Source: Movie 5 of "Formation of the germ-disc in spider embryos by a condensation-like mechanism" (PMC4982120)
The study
The author films and stains living and fixed embryos of the common house spider Parasteatoda tepidariorum to ask how the germ-disc forms, and whether single-cell migration, cell shape changes, cell division or zygotic transcription is involved. Inhibitors are injected to test these possibilities.

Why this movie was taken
It is the actin test. One embryo was injected at early stage 3, when the germ-disc is about to form, with the actin inhibitor cytochalasin D (label CD; methods give 100 µM final, into the perivitelline space). Single panel, greyscale, live imaging, apparently bright field; no fluorescent marker is stated. In bright field, the paper says, nuclei with attached perinuclear cytoplasm are prominent, large yolk globules surround them, and cell outlines are not visible. The control injection (1% ethanol) is not in this view. The printed clock runs from 10 to 660 min, with 66 frames, so about 10 min apart; whether zero is the injection is not stated. Room temperature; no scale bar seen.

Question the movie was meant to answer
How do the cells and the embryo as a whole behave over time when actin is inhibited at this stage?

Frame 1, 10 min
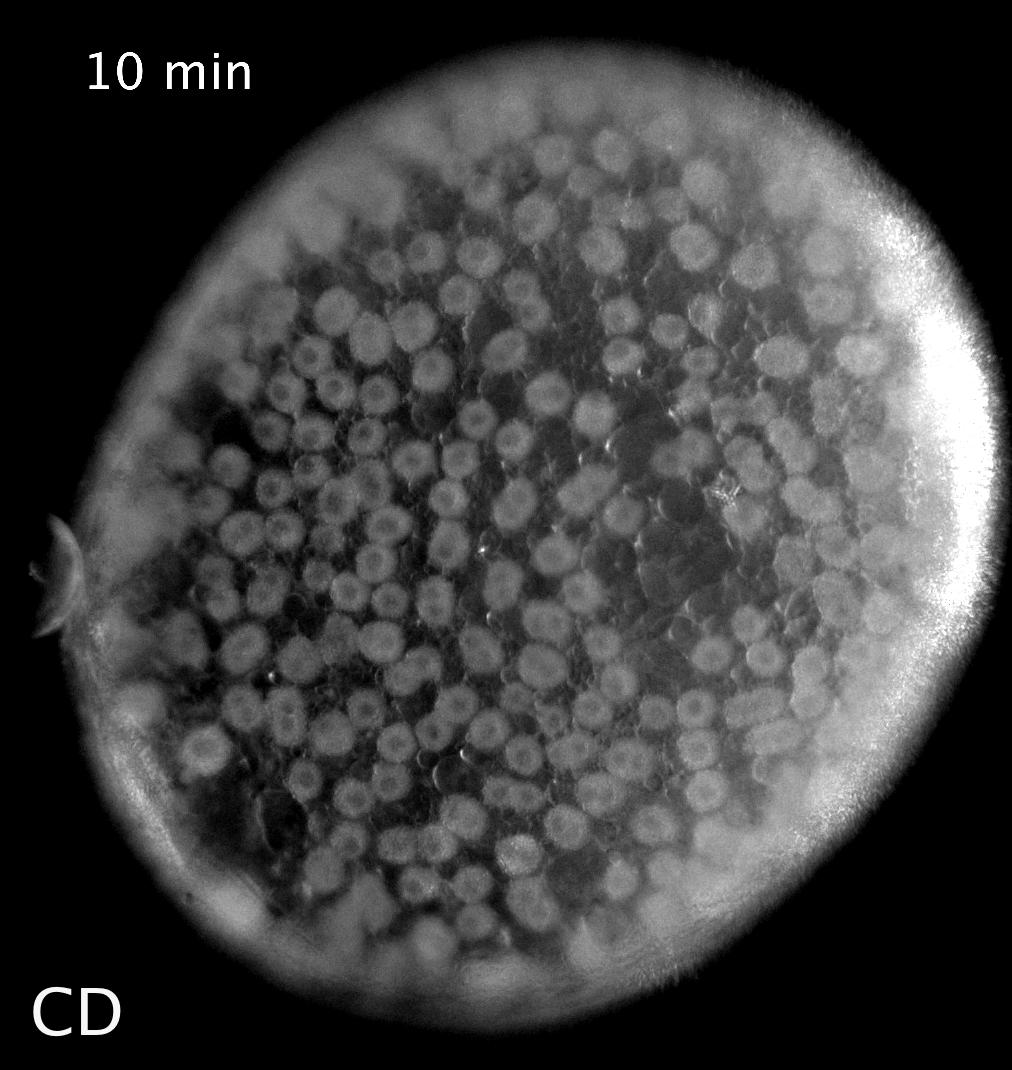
This is the surface of a spider embryo just as the germ-disc should begin to form. Each pale, rounded body is a nucleus with its attached island of cytoplasm, and many show a darker nuclear centre inside a paler rim. Large yolk globules fill the darker spaces between. Other work indicates that spider blastoderm is already cellularised by now, so each island should belong to a yolk-rich cell whose borders bright field cannot show. Normally many of these cells become concentrated on one side of the egg as the germ-disc, which will make the embryo proper, while the remainder stay sparse over the yolk.

Cytochalasin D caps growing actin filament ends. It could therefore disable crawling, cortical contraction and shape change, and the ring that completes cytokinesis, while leaving microtubule-driven mitosis largely able to proceed.

At 10 min the islands are still discrete and cover most of the visible surface, with no compact disc. Spacing is uneven: smaller islands lie closer together on one side, while elsewhere larger ones surround patches of bare yolk. Several are elongated, bilobed or paired, probably from recent or ongoing division, though incomplete separation under the drug is possible. One frame cannot tell whether this unevenness preceded treatment.

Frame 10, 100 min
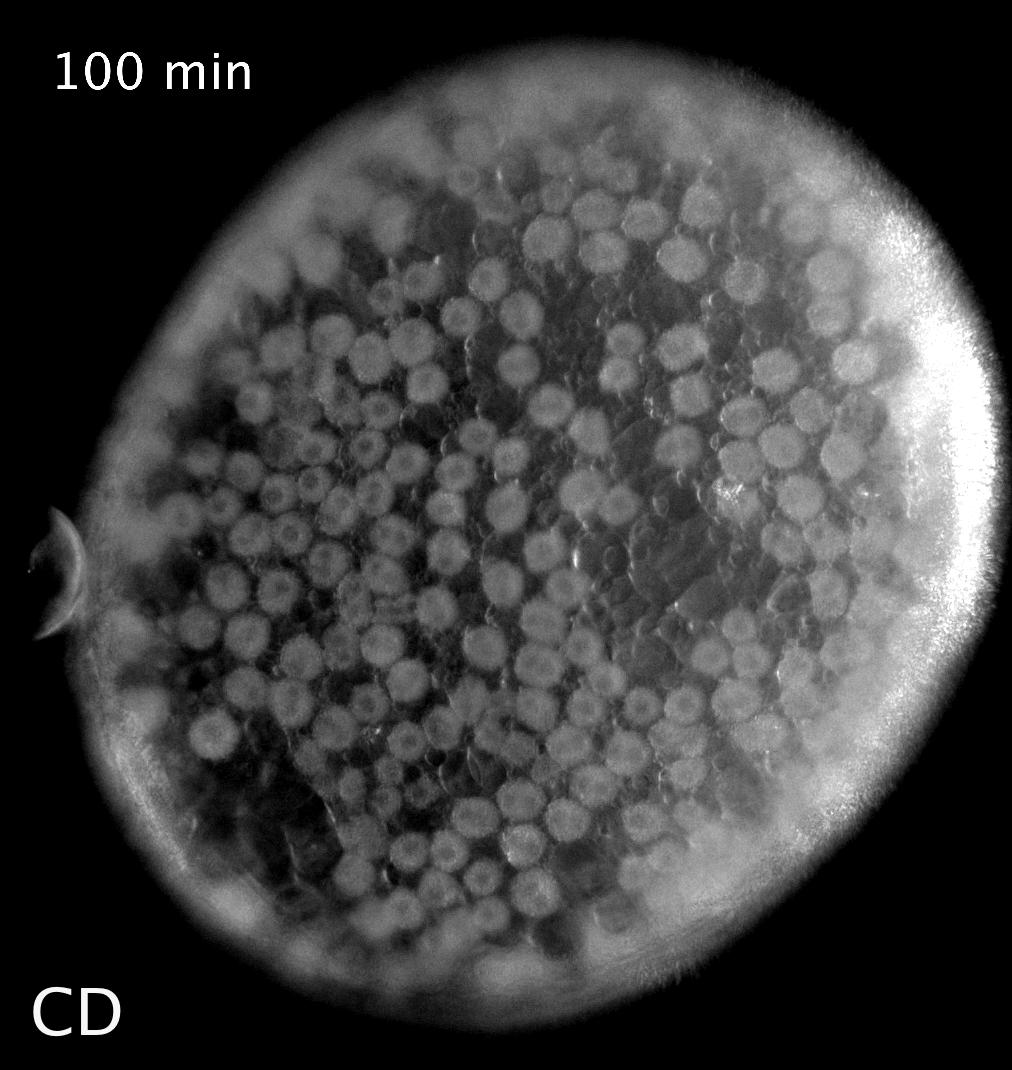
The cells divide but cannot keep their daughters apart, while the layer only begins to draw together. In the centre of the dense region, islands stretch and split into smaller, ill-defined pairs by about 50–60 min. In one group of four, the daughters then slide back together: around 80 min two nuclear centres share one outline, and by 100 min four larger islands stand where four began. Nearer the edge of this region, islands are still splitting at 70–100 min. On the sparse side, an island bilobed at 10 min is single by 30–40 min, and two separate neighbours become one by 100 min.

This is what furrows that start and then regress would produce, leaving binucleate cells, and it suggests that the drug is acting on actin. In an untreated film from this study, dividing islands also turn hazy, but two daughters reappear and stay apart.

Movement is slight but directed inward. Islands at one edge of the dense region shift about half an island's width toward its middle, those on the sparse side about a quarter. The large yolk patch stays open, and a bare area near one margin widens as islands leave it or sink.

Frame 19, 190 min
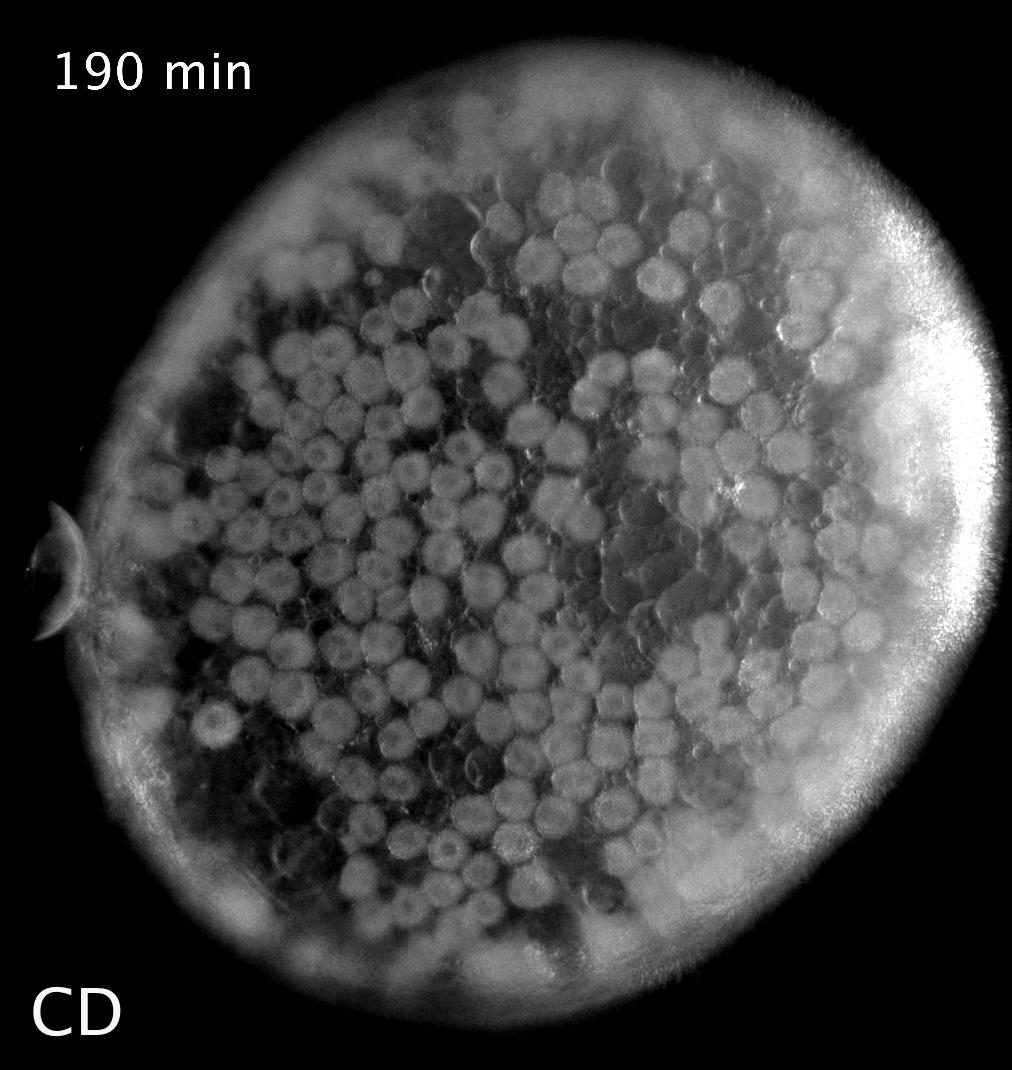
Despite the actin inhibitor, the cells are now slowly drawing together. Islands on the sparse side travel toward the dense region by about two-thirds to one island's width, at roughly three times their earlier rate and without a burst. Those in the middle of the dense region barely move, so they crowd together, and compact clusters form on the sparse side. The uneven displacement is hard to explain by rotation of the egg alone.

Neighbours largely keep their order and the large bare yolk patch moves with them, which suggests shared movement of cells and yolk rather than individual crawling. Residual actomyosin contraction may drive it if the block is incomplete; passive yolk flow is another possibility. Patchy gaps remain and no continuous disc has formed.

Division keeps failing. Near the edge of the dense region, small daughters that stood apart at 100 min rejoin: by 130–140 min they form two-lobed islands with two nuclear centres inside one outline, and by 190 min most are single and round. The discrete islands here are therefore mostly rejoined cells rather than new, separate daughters.

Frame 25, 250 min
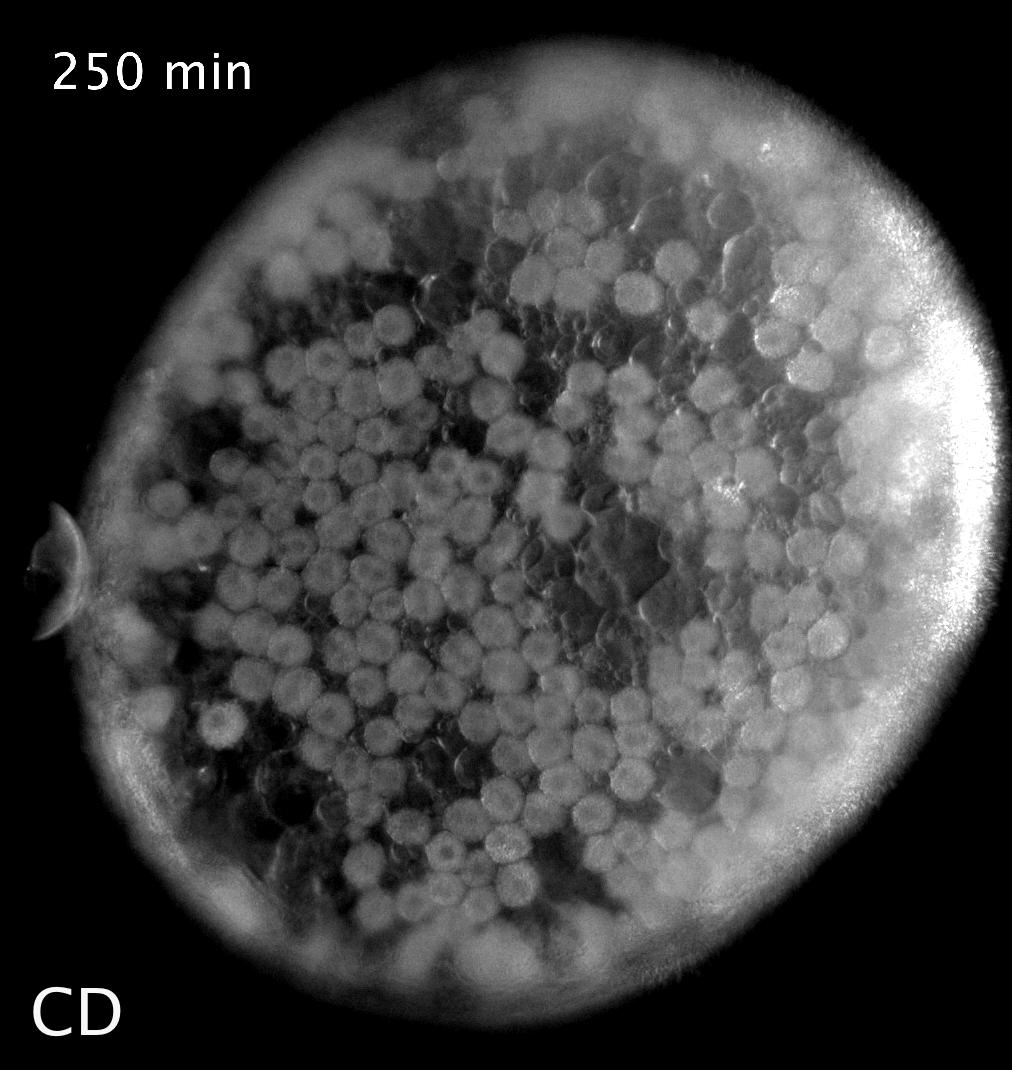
The cells are still slowly converging despite cytochalasin D, with no burst of movement and no embryo-wide wave of division. Islands on the sparse side travel toward the dense region by half to two-thirds of an island's width, and others come into view from that margin. Islands at the far edge of the dense region hold position or edge very slightly the opposite way. This argues against simple rotation of the egg and for real compaction: gaps within the dense region shrink, and many islands now touch.

Neighbours still mostly keep their order, fitting collective displacement better than individual crawling. Incomplete actin block could leave some cortical contraction, and yolk flow remains possible. Microtubule-based pulling is less likely, because another film of this study reports that the disc still forms with colchicine.

A few cells divide out of step. One island at the edge of the dense region lengthens from about 210 min and shows two nuclear centres within one outline by 250 min, when several neighbours are also turning hazy. Packing stays patchy. The large yolk gap persists and moves with its surroundings, now dominated by one dark, angular globule; yolk globules may have fused, or a deeper one may have surfaced.

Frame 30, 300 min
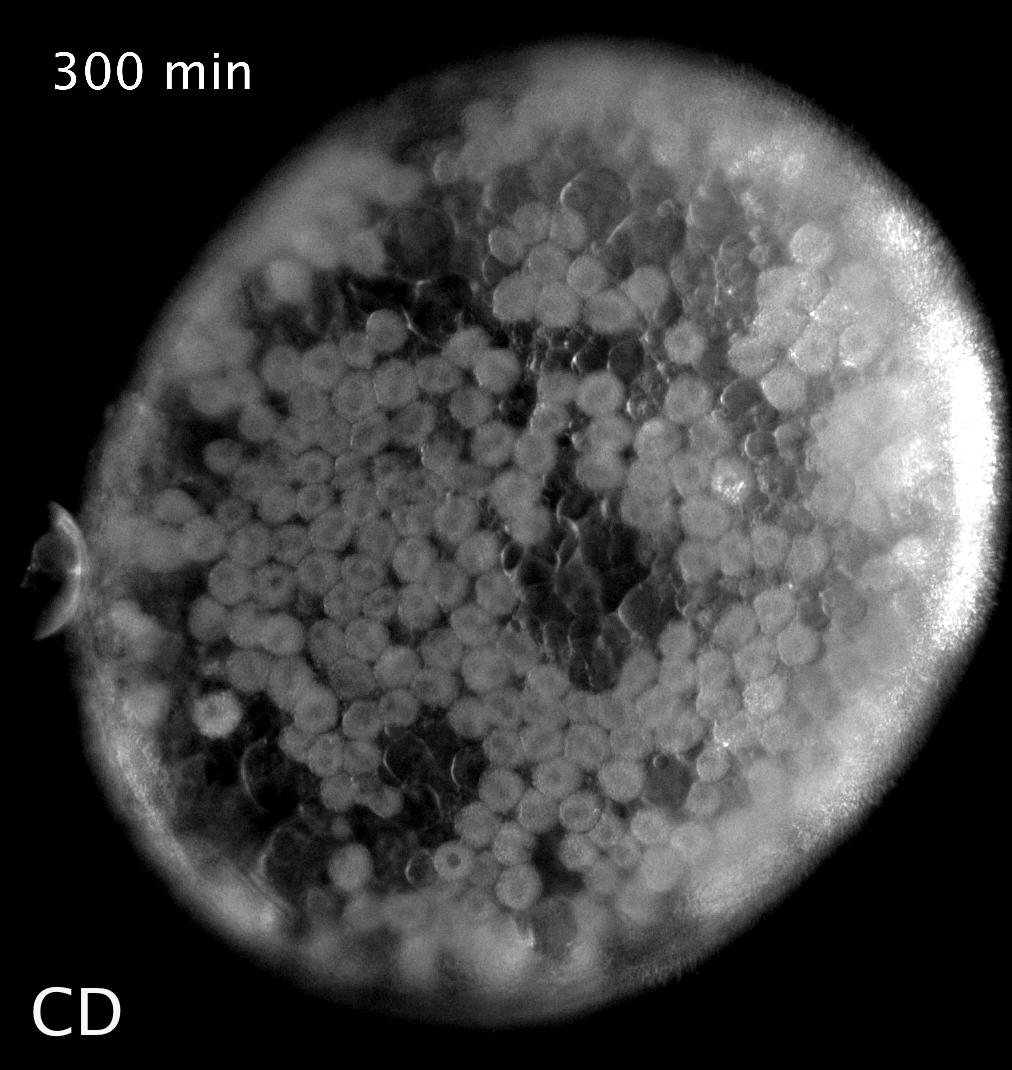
The cells continue to compact despite cytochalasin D, but the sheet they form is opening as well as tightening. Islands on the sparse side travel another half to two-thirds of an island's width toward the dense region, gradually and with neighbours largely in order, while most on its far side hardly move. A broad pale patch with blended island outlines comes in with them from the sparse margin, probably crowded or piled cells, although lighting from that side may exaggerate it.

At one edge of the field, islands draw away or sink from view. The yolk gap there widens and joins the bare margin, leaving only a few islands beyond it. The central gap shifts with its surroundings, and its single large globule gives way to several outlined ones, so fusion is a less likely explanation than surfacing and rearrangement of yolk.

In the crowded centre, a local group of islands divides: they lose their outlines by about 260 min and small bodies with their own nuclear centres appear by 270–300 min. Meanwhile the nearby island that had two centres at 250 min is single again by 280 min, so separation still fails. Probably some force pulls cells together while adhesion or cortical continuity is too weak to close gaps.

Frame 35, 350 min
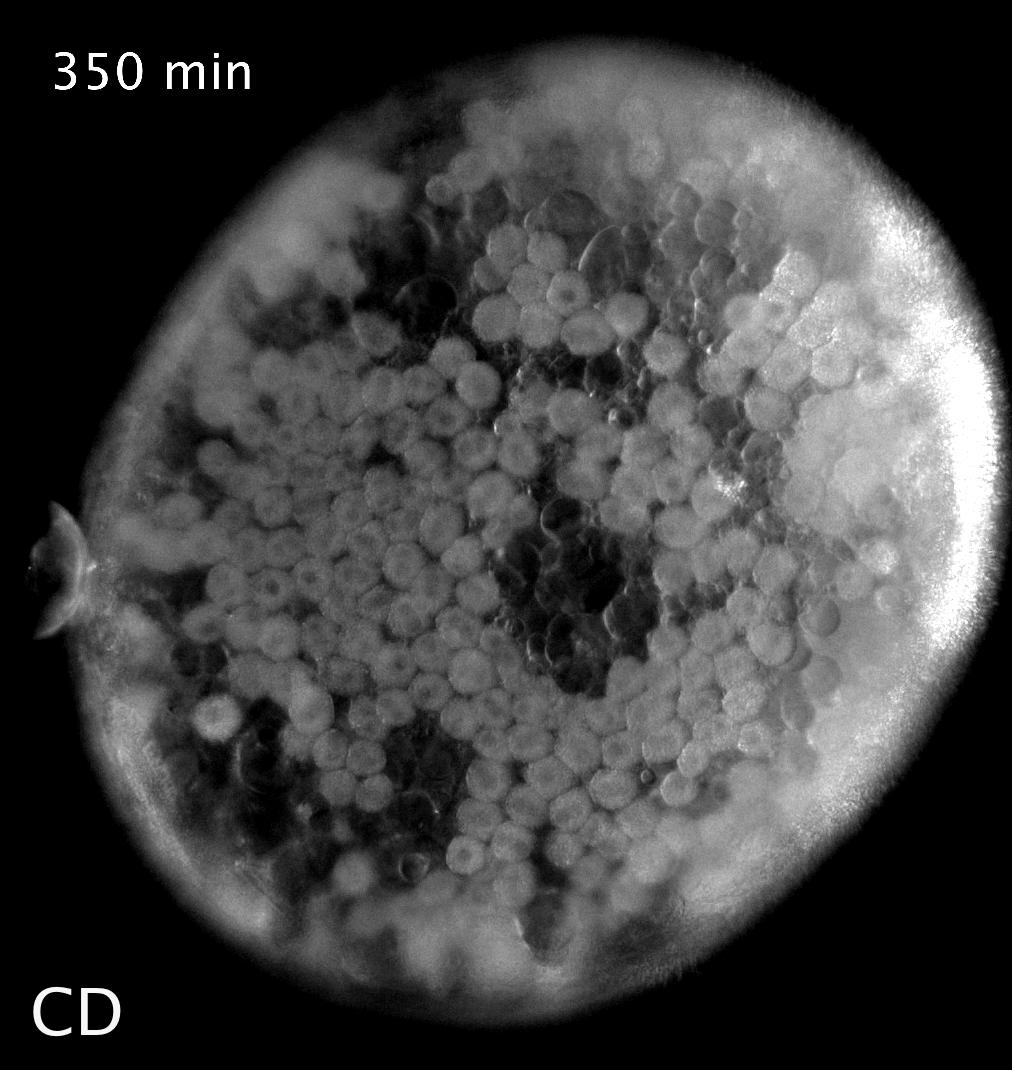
The cells keep converging on the dense region despite cytochalasin D, at much the same slow pace, but they still do not form a continuous disc. Islands on the sparse side travel about half an island's width while those on the far side hold place or drift slightly outward. Small speckles over one sparse-side island stay fixed as the cells around them slide past; they probably sit on the eggshell, and so reveal real embryo movement.

One cluster of nine islands moves as a unit with its arrangement intact and no division. This strengthens the case for collective displacement over individual crawling, but does not distinguish residual cortical tension from yolk flow.

The central yolk gap becomes rounder as its upper arm narrows, yet its area hardly changes, so it is carried along rather than closed. Its globules rearrange, and more are exposed between the outer clusters. In the dense centre, small bodies left by the recent local division draw back together: some share one outline with two nuclear centres at 310 min and look single by 340–350 min. Crowding or sinking adds to the blur there. Nothing indicates a division shared by the whole embryo.

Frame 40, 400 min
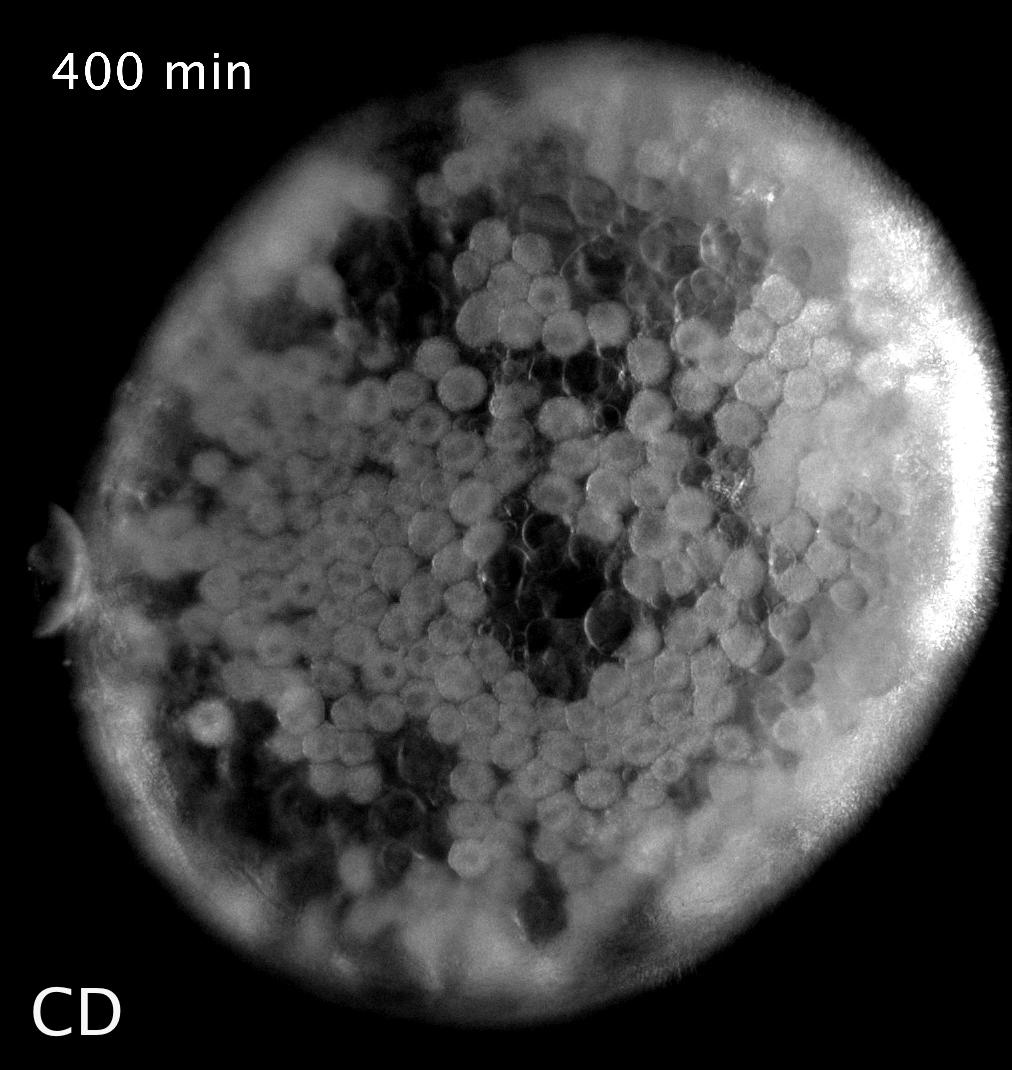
The cells are still being drawn toward the dense region at the same slow, steady pace, and the pull is graded. Islands on the sparse side move about two-thirds of an island's width, those around the central yolk gap less than half, and those deep in the dense region almost none. Such a gradient indicates shortening of the whole layer rather than rotation, and the nine-island cluster again travels intact.

Because the gap's sparse-side edge advances faster than its dense-side edge, the gap now narrows slightly, so my view that it was merely carried along needs softening. It does not seal, and more yolk globules are exposed around the outer clusters, so the layer compacts in some places and parts in others. Weak residual actomyosin tension acting on a poorly connected layer would fit, but yolk flow remains possible.

In the dense region, islands near its outer margin blur, probably sinking or curving out of focus. No division wave appears, but one island beside the gap's upper end lengthens at 360–380 min, becomes two-lobed and rounds up as a single body by 400 min, another probable division without separation.

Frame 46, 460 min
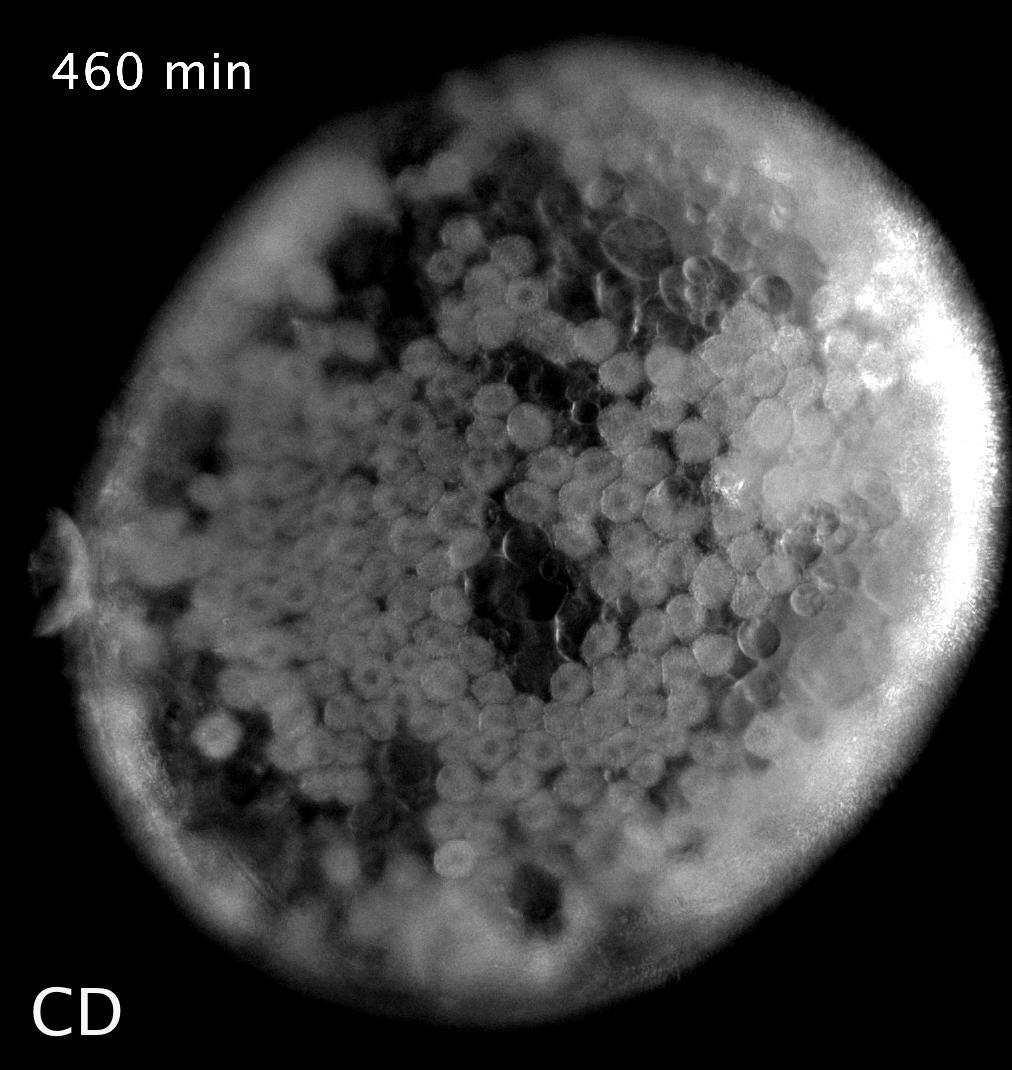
The cells are still converging at the same slow, graded pace, now with closer contact among those arriving from the sparse side. These islands travel about three-quarters of an island's width, while the dense region shifts little. Their outlines look more angular where they meet, suggesting that compaction presses them together; the membranes themselves remain invisible.

Yolk globules beside the outer islands move inward with them, including a multilobed group that keeps its general form. Cells and surface yolk therefore travel together, either because the globules lie inside yolk-rich cells or because both are dragged by one contracting or flowing layer. Neither case requires individual crawling.

The central yolk gap narrows further but stays open, and yolk remains bare around the outer clusters. No division wave is visible, but single cells divide. In the nine-island cluster one lower island, round at 420 min, lengthens, turns mottled and becomes two-lobed by 460 min, which explains much of the blurring there. Near the upper edge of the dense region, another island shows two nuclear centres inside one outline from about 440–450 min. A shared outline around two nuclei is what blocked cytokinesis should leave, and it is hard to explain by overlap alone.

